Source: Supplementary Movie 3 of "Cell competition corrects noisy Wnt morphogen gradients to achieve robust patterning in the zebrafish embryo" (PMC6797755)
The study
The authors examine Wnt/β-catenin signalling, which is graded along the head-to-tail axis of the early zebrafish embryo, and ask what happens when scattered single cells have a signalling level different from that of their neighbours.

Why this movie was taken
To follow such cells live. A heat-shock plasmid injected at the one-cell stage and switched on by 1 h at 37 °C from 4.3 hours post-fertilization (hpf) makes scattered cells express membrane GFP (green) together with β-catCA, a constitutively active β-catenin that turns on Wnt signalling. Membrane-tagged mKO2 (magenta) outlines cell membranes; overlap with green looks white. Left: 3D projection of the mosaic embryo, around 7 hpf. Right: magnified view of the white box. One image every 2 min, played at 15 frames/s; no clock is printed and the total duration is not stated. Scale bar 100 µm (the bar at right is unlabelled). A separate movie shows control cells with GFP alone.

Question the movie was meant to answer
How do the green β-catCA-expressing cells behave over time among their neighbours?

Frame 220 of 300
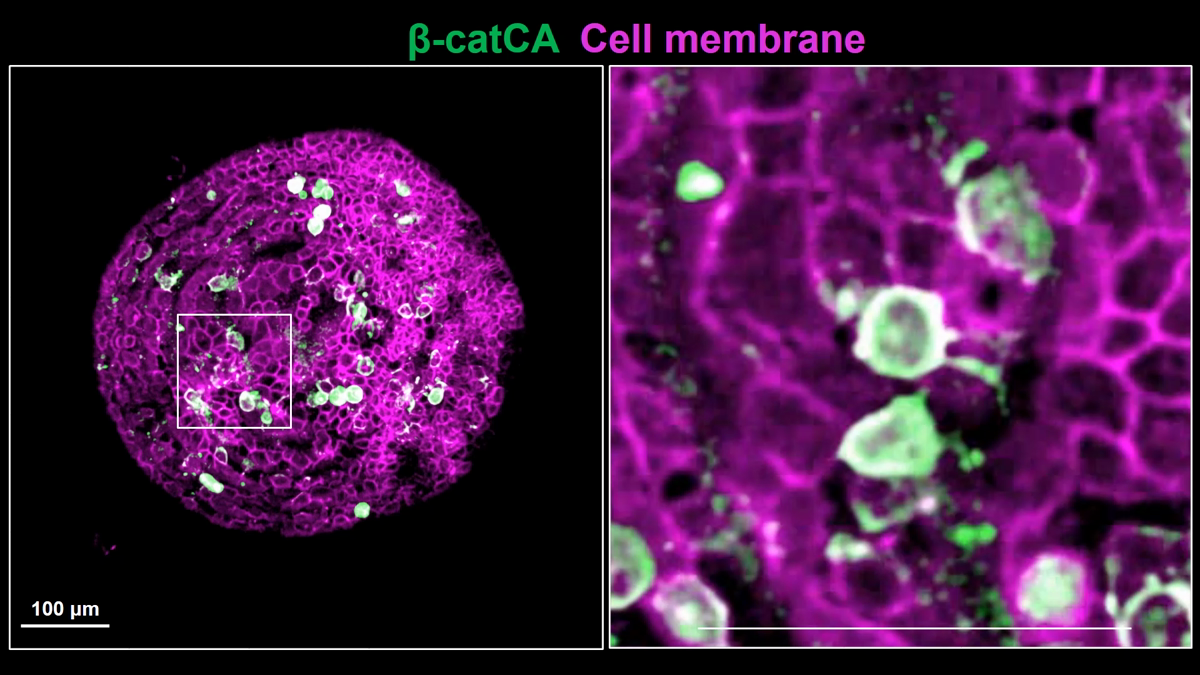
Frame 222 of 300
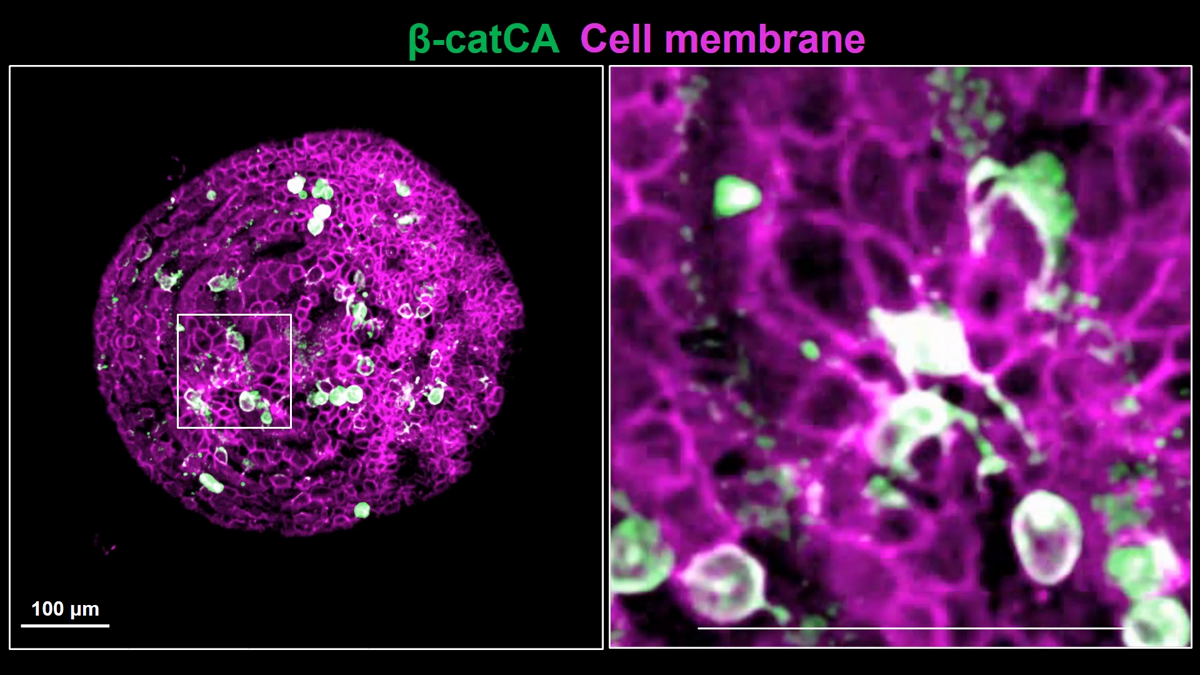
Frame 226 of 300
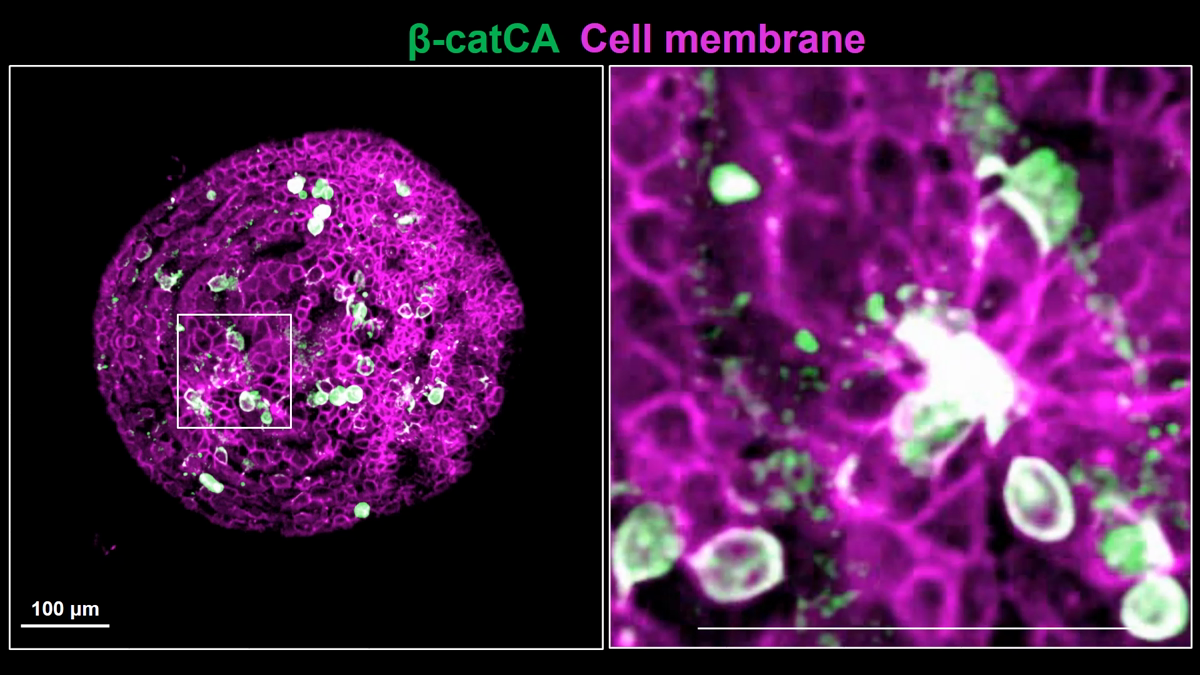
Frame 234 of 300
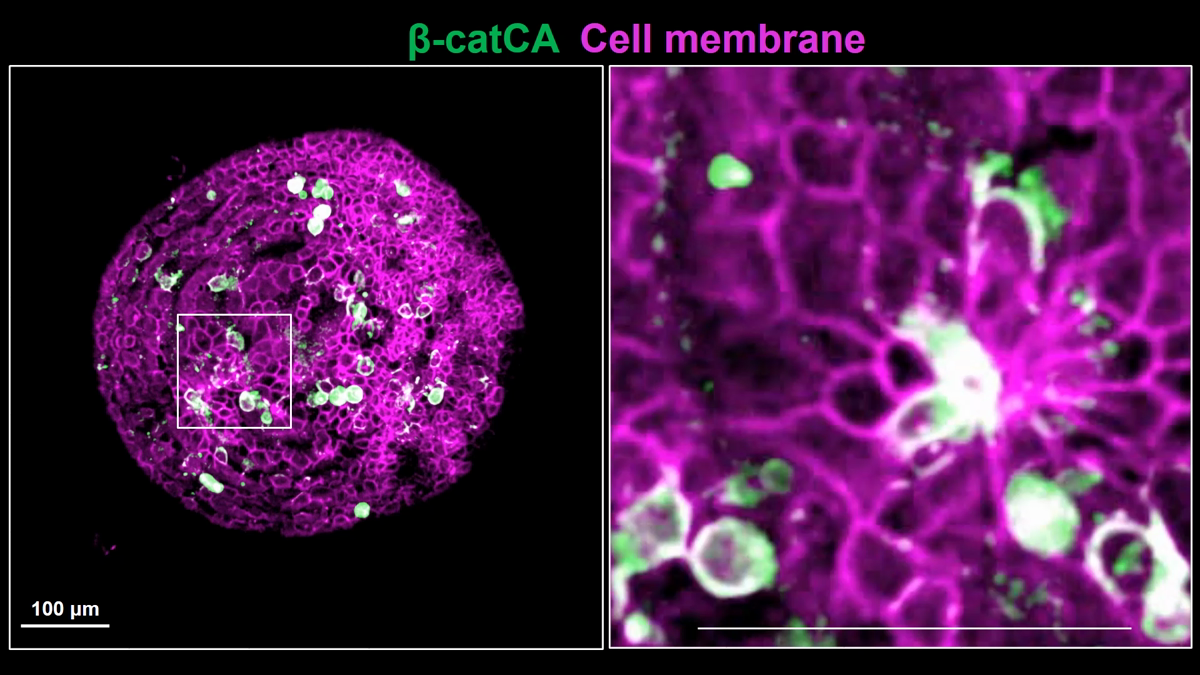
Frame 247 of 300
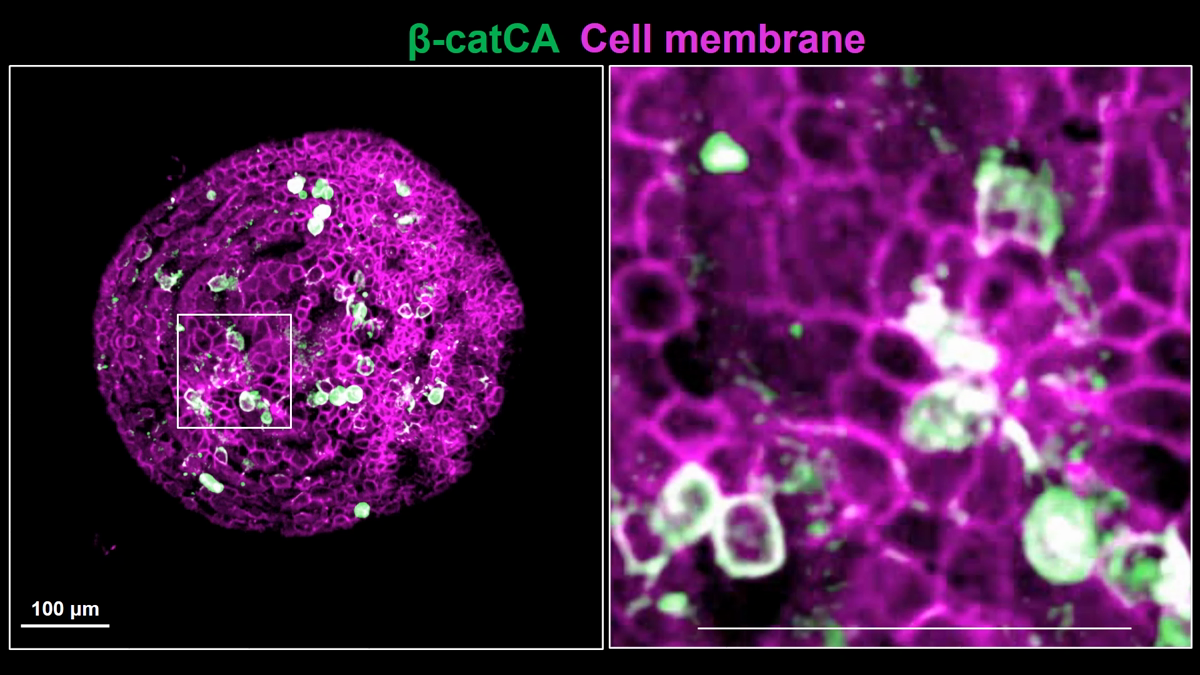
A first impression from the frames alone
Sudden long-range contraction, twice: mosaic tissue snaps into a rosette within one imaging step, then relaxes. Seen: polygonal neighbours become radial spokes between frames 220 and 222. The rosette is most complete near 234, loosens by 247, and a second gathering starts at 249. Established: neighbours of dying epithelial cells can assemble actomyosin and close the site. Inference: tissue so far away responding within one 2-min image suggests stored tension released at a threshold, as in failure of a junction or closure of a gap, more than slow death of one cell. The background predicts fate differences between cells and does not predict repeated tissue-scale pulses.

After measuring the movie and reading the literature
Fish embryo tissue twice jerks toward nearby spots
In one zebrafish embryo carrying scattered Wnt-activated cells, tissue more than 100 µm away twice jerked inward within one to three 2-minute images and then slowly moved partly back, but an embryo without such cells in the same paper also jerks, so the cause is unknown.

What cannot be decided comes first. The movie has no marker of myosin, calcium, cell layer or death, so cause and mechanism are untested. The one available test of Wnt specificity went against it: Movie 2, an embryo without β-catCA, also jerks toward a focus, over two 1.2-min steps, by 5.9 and 4.7 µm on average around the best-fitting centre.

The movement itself is real. In the one β-catCA embryo, 2 bouts occur in 66 intervals. In the first, about 44,000 µm² moves more than 4 µm in one step; the second takes three steps. The next largest interval is 965 µm². Inward motion is 4.3 µm at 60-80 µm from the focus and 3.3 µm at 120-140 µm. With the focus fixed, the first jerk is 3.96 µm against a quiet mean of -0.02, SD 0.25, over 32 intervals. The magnified panel replays the same bouts.

Relaxation is partly confirmed. Seven successive steps after the first bout and six after the second are outward, recovering about half and 80% of the displacement (my arithmetic). Spoke-like membranes hardly relax between bouts. The first reader's picture of one site contracting twice is too simple: the centre shifts by about 45-100 µm, nearer a second group of expressors.

Artefact is unlikely but not excluded. Sparse slices can swap layers, and far-side correlation dips at the first jerk, but brightness is steady and the radial field decays with distance.

The GFP-only embryo has 0 of 50 intervals above threshold, but pulses of 3 µm would be missed and about 100 min is too short to prove absence. Thus 2 of 3 embryos examined show a jerk, including one without β-catCA.

My preferred reading, at 45%, is contraction or breach closure of the surface epithelium around damage. Expressors die in both layers, and Xenopus epithelium contracts transiently on cell lysate or ATP, the nearest work I opened. Against it, GFP area and brightness at the focus do not fall, so no lysis is seen, and recoil is slower than in frog. Stored-tension release remains possible.

The passages and Figs 2-6 and Supplementary Figs 2-3 examined do not report it. Eight searches found no zebrafish gastrula report. What is new is the instance, not the kind. Many embryos should be imaged fast with myosin, calcium and death markers, with and without β-catCA and p35.

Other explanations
(1) Passive release of tension at a failed junction or torn sheet, about 20%. For: one-step onset. Against: slow return; inward or outward sign depends on geometry and cannot decide without force measurement. (2) Pulse specifically due to Wnt mismatch or dying β-catCA cells, about 12%. For: both bouts centre near expressors (1 embryo); 0 of 50 intervals in GFP-only. Against: Movie 2 jerk without β-catCA; expressors are common there; no lysis seen; no death marker. (3) Handling, mounting, or light injury alone, about 15%. For: dechorionated, agarose-mounted embryos; could act in both embryos. Against: not directly seen. (4) Stage, focus, skipped-image or projection artefact, about 8%. For: only 12 slices, far-half correlation dip. Against: far-half brightness steady (132.6 to 131.8), radial field decaying with distance, smooth outward return over 6-7 images. Timestamps unavailable.

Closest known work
NEAREST OPENED: PMC12516192 (passages): Xenopus embryonic epithelia contract transiently and supracellularly on lysate or ATP through P2Y2. Same: fast, multicellular, transient. Different: frog, applied stimulus, about 2 min. Left as new: only the instance, spontaneous or injury-linked jerks over more than 100 µm with slow partial recoil in zebrafish gastrula. Also opened in passages: PMC10918254, wound-evoked calcium and actin waves across Xenopus epithelium, deliberate wounds; PMC6224566, vSrc cell extrusion from the zebrafish surface layer, single-cell ring; PMC5665469, laser-damaged zebrafish surface cells extruded by a neighbour ring. Not opened: PMC8360906 (listing). PMC2789981 (Joshi et al. 2010, three stimuli induce rapid epithelial contraction) was tried and is unavailable. Memory lead not found: Takeuchi et al. 2020, calcium waves and directed movement during extrusion, possibly including zebrafish.

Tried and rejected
Specific to β-catCA: came out against. Same focus twice: not supported, centre shifts. Full return of one tracked cell, in my first report: narrowed; its distance matched (346 px before and after) but its position did not, (89,65) to (110,40), so drift contributes; replaced by ring flow. Expressor collapse or lysis: not supported by area or GFP. Replay counted as extra events: rejected. Movie 2 radial pattern at 102-112: mainly tissue entering the imaged depth, affine R2 0.58, not counted. A check gave no output; rerun as 32-34. The fixed-focus series for the control in a check was computed but not printed, so it is not used.

